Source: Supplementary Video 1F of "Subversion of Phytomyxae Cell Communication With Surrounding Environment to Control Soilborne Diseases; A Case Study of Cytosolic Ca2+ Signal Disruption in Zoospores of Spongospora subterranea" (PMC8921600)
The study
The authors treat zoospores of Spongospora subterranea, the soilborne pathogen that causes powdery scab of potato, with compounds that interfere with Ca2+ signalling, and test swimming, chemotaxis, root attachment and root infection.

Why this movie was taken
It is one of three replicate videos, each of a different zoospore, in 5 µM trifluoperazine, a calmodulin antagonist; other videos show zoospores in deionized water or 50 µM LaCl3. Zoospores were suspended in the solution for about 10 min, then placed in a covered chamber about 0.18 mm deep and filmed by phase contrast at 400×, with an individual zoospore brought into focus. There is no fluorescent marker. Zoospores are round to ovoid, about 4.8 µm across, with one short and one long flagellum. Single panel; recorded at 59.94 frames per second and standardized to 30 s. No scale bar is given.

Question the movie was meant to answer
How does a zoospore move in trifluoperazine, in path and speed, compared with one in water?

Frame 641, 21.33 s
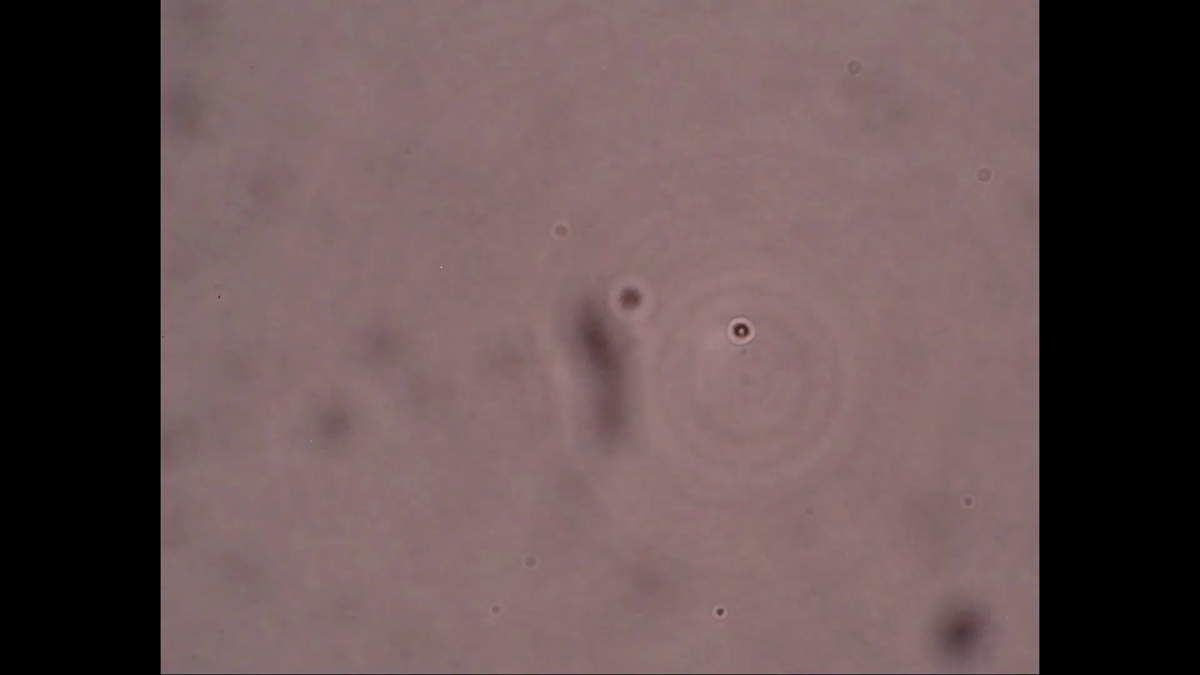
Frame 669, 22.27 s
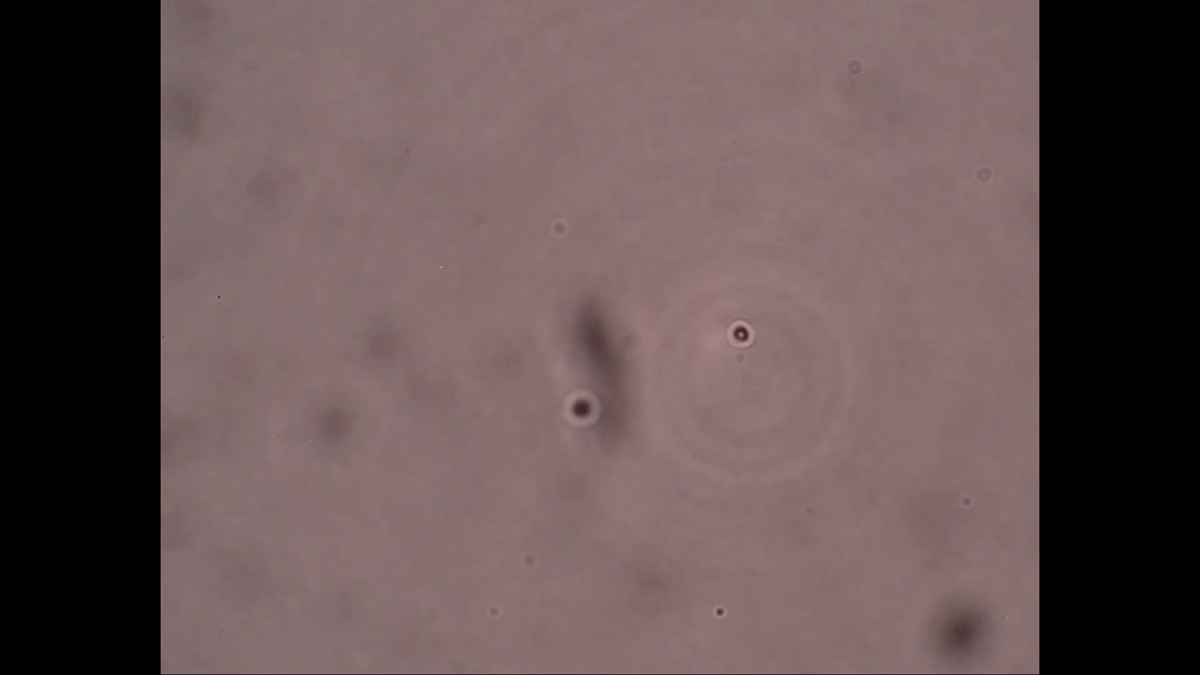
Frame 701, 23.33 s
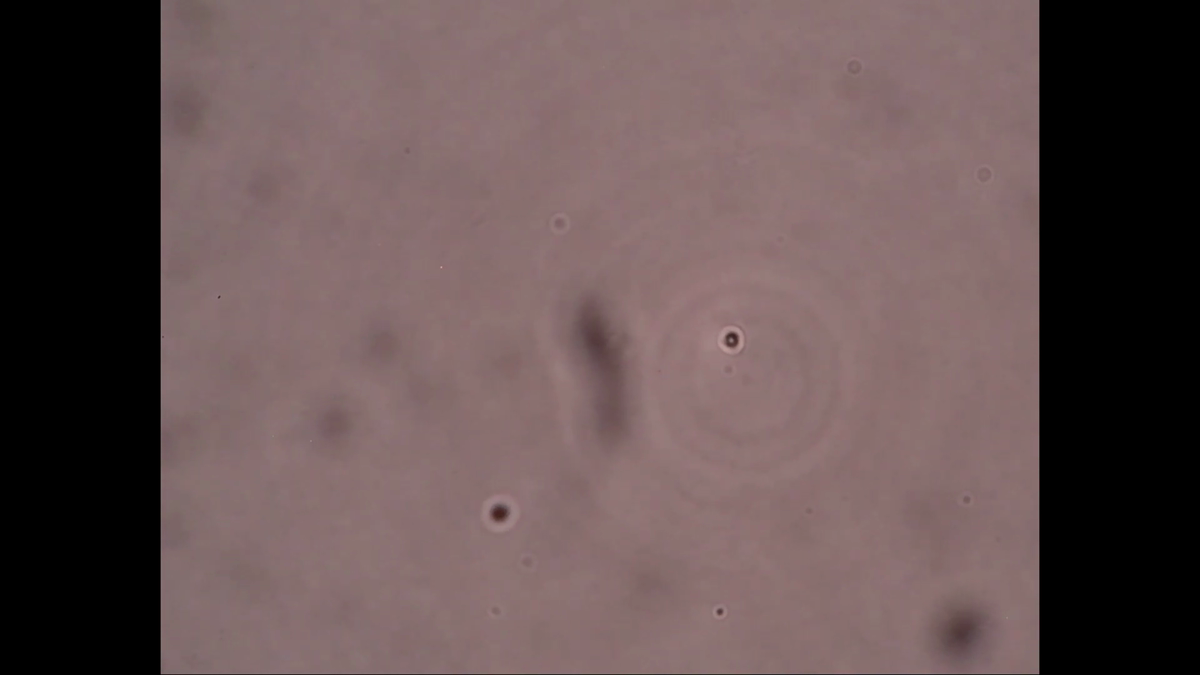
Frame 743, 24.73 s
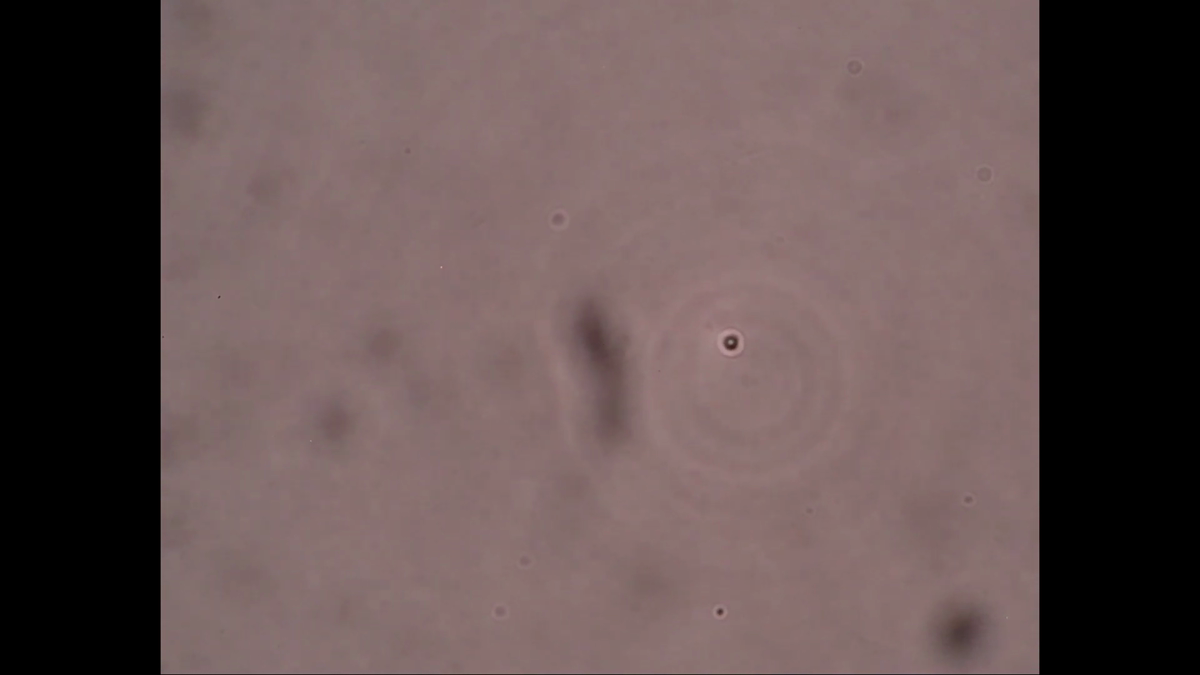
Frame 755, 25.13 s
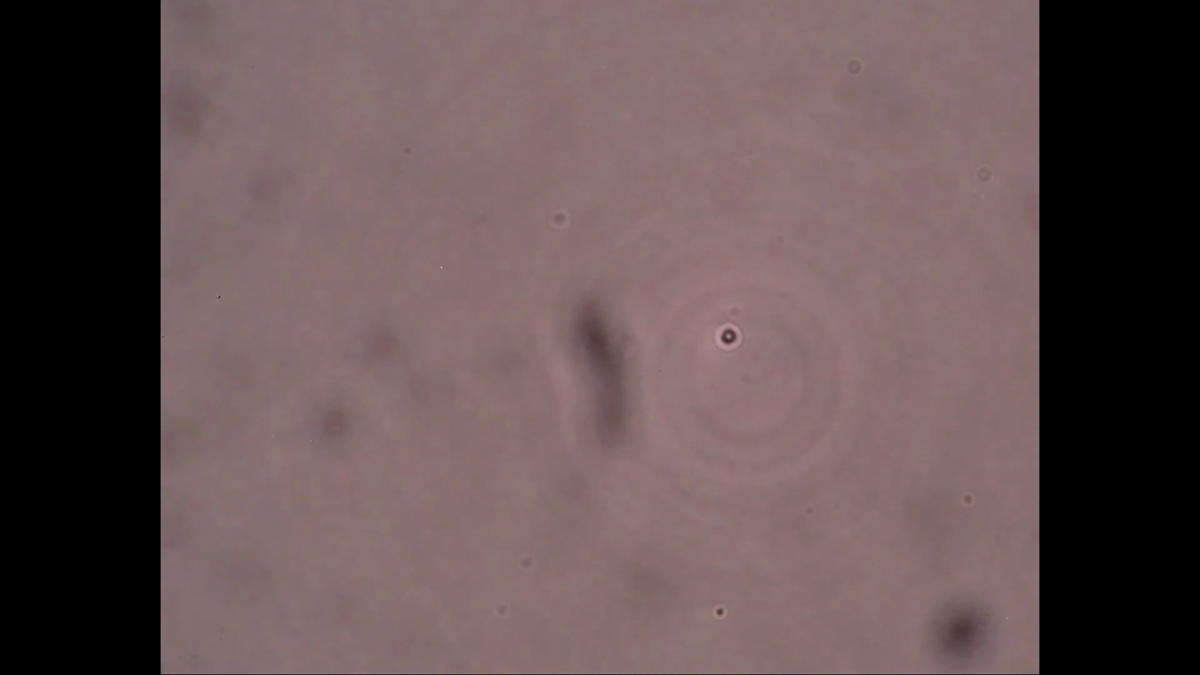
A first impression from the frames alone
The speck's rotation speeds up before the zoospore recovers regular circling. Seen: the speck barely changes angle around the cell until about 23.3 s, then swings clockwise. It turns at very roughly 100° per second between 24.0 and 24.8 s and 180-200° per second by 25.1-25.7 s, at near-constant distance. It keeps turning while the cell stalls within 24.7-25.1 s. By 25.7 s it lies on the cell's leading side, and it travels about 20 µm/s or more, faster than the cell. Its final rate is close to that of the former 2.5 s loops. Inference: if it is attached, it reports rotation of the cell or flagellum, so turning torque recovers before steady travel. The two outputs might come from the two unequal flagella, or from one flagellum whose asymmetric beat recovers before its propulsive beat. If it is free, it reveals a flagellar flow much faster than the cell's own progress, as expected of a held cell that pumps fluid.

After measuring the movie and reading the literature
A speck turns together with the zoospore
In one event in one film, a tiny speck beside a drug-slowed potato-pathogen zoospore turns together with the cell as it starts circling again, so it is probably being carried by the cell and does not show that turning recovers before swimming.

This rests on one speck, one zoospore and one restart. Four tests that would settle it could not be run: full frame rate, tracers beside this cell, resolved flagella and a second event. Attachment is therefore inferred.

A Spongospora zoospore, assigned to trifluoperazine by file order, swims small clockwise circles, sits almost still from about 11.5 to 21 s, then moves and circles again. The first reader saw a speck that seemed to spin up before the cell recovered. The speck is real, and the reported angles and rates are about right. The claimed order is not supported.

I tracked the cell, the speck and, separately, the body's orientation from its own image. From 23.2 to 26.3 s the speck turns 353° and the body 318-344°. With the common trend removed they correlate at 0.60-0.65 after 24 s, but only 0.30 at 22.5-24 s. Averaged in the body's rotating frame at 24.2-26.2 s, the speck stays one spot about 8 µm out; without rotation it vanishes. The body passes 100 degrees per second at 23.93 s, the speck at 24.13 s, and the loop restarts at about 24.0 s. The supposed stall contains 2.5 µm of travel; in two short pauses body and speck slow together and keep turning.

Some results go against this. The speck passes 60 degrees per second at 23.4 s, earlier than the body at 23.87 s. It also moves outward, from 6.5 to 9.5 µm, before the spin-up. A flexible flagellum or a free particle would fit these. The new circling is slower and smaller than the old.

One free speck in Video_4, about 9 µm from a slower cell, does not circle while that body turns 932°. This argues against a strong flow there; it does not test this cell. None of five other movies shows a clear matching speck. Edge features turn with the body in 2 of 4 windows in Video_4 and 4 of 4 in Video_7, but may belong to the cell's halo.

The best reading is a particle or swelling carried by the cell, about 80% likely. The source paper describes and plots circling with pauses but mentions no speck or body rotation. Body rotation before recovered travel is known in Phytophthora zoospores. What is left as new is small: a co-rotating speck in one Spongospora zoospore. It says nothing yet about which flagellum acts, or about the drug.

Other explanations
On what the speck is: 1) Free particle in a flagellar flow, about 15%. For: changing distance, weak lock before 24 s, no visible link. Against: fixed place in the body frame after 24 s, ahead of the cell; one free speck in Video_4 does not circle. No tracer was tested beside this cell. 2) Image artefact or other, under 5%. Against: moves with the cell over a static background, with focus-dependent contrast. 3) Particle on a flagellum that can move relative to the body: about 25%, counted inside the 80% for a carried speck. For: distance change, position ahead, early swing. Against: no flagellum seen.
On the order of recovery: 4) Turning force returns before propulsion, about 5%. For: speck swing from 23.4 s; turning continues through two pauses. Against: body turning and loop restart coincide at about 24.0 s, and the cell already moves at 5-7 µm/s at 22.4-23.4 s, so translation came no later. 5) Measurement lag: template tracking would make the body look late, so it cannot create the body's lead at 100 deg/s, but it could contribute to the speck's earlier crossing at 60 deg/s. With about 0.1 s smoothing, order within about 0.2 s is unresolved.

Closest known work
Nearest opened: PMC9068220 (passages): in Phytophthora zoospores the posterior flagellum stops, the anterior one rotates the body, then the cell steers and regains speed. Same: body rotation and heading tracked through a turn in a biflagellate zoospore. Different: oomycete, no drug, flagella resolved, much faster. PMC8921600 (source, opened): same circling and pauses, no speck. PMC4354980 (passages opened): non-rolling sperm swim circles and tethered sperm spin. PMC10004597 (abstract only): model of bead cargo on Chlamydomonas flagella. PMC11554144 (abstract only): Phytophthora turn rates under an attractant. Left as new: only that a speck co-rotates with one Spongospora zoospore through one restart. Six searches of openly licensed papers found no such report; this does not cover the closed literature.

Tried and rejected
Speck ahead of cell recovery: tested with body registration in four radius ranges, loop phase, heading and speed; no lead at the main spin-up, but the 60 deg/s crossing went the other way (speck 23.4, body 23.87 s). Raw correlation: discounted because both angles trend. Loop phase and heading: over 23.2-27.2 s each differs from speck angle by about 42° SD, because the cell was not yet looping at the start and the late track is poor. Flow: tested only with one free speck in Video_4. Flagellum in rotating-frame averages: not seen. Body-lock test in Video_4: failed at 1.5-4.5 s (best without rotation) and 5-8 s (best at 1.5 times body rotation), passed at 8.5-11 s weakly and 19.8-23 s. Video_7, assigned to LaCl3 by file order, turns at about 265 deg/s; treatment labels were not verified. Another zoospore passes at about 19-24 s; one event, not interpretable.

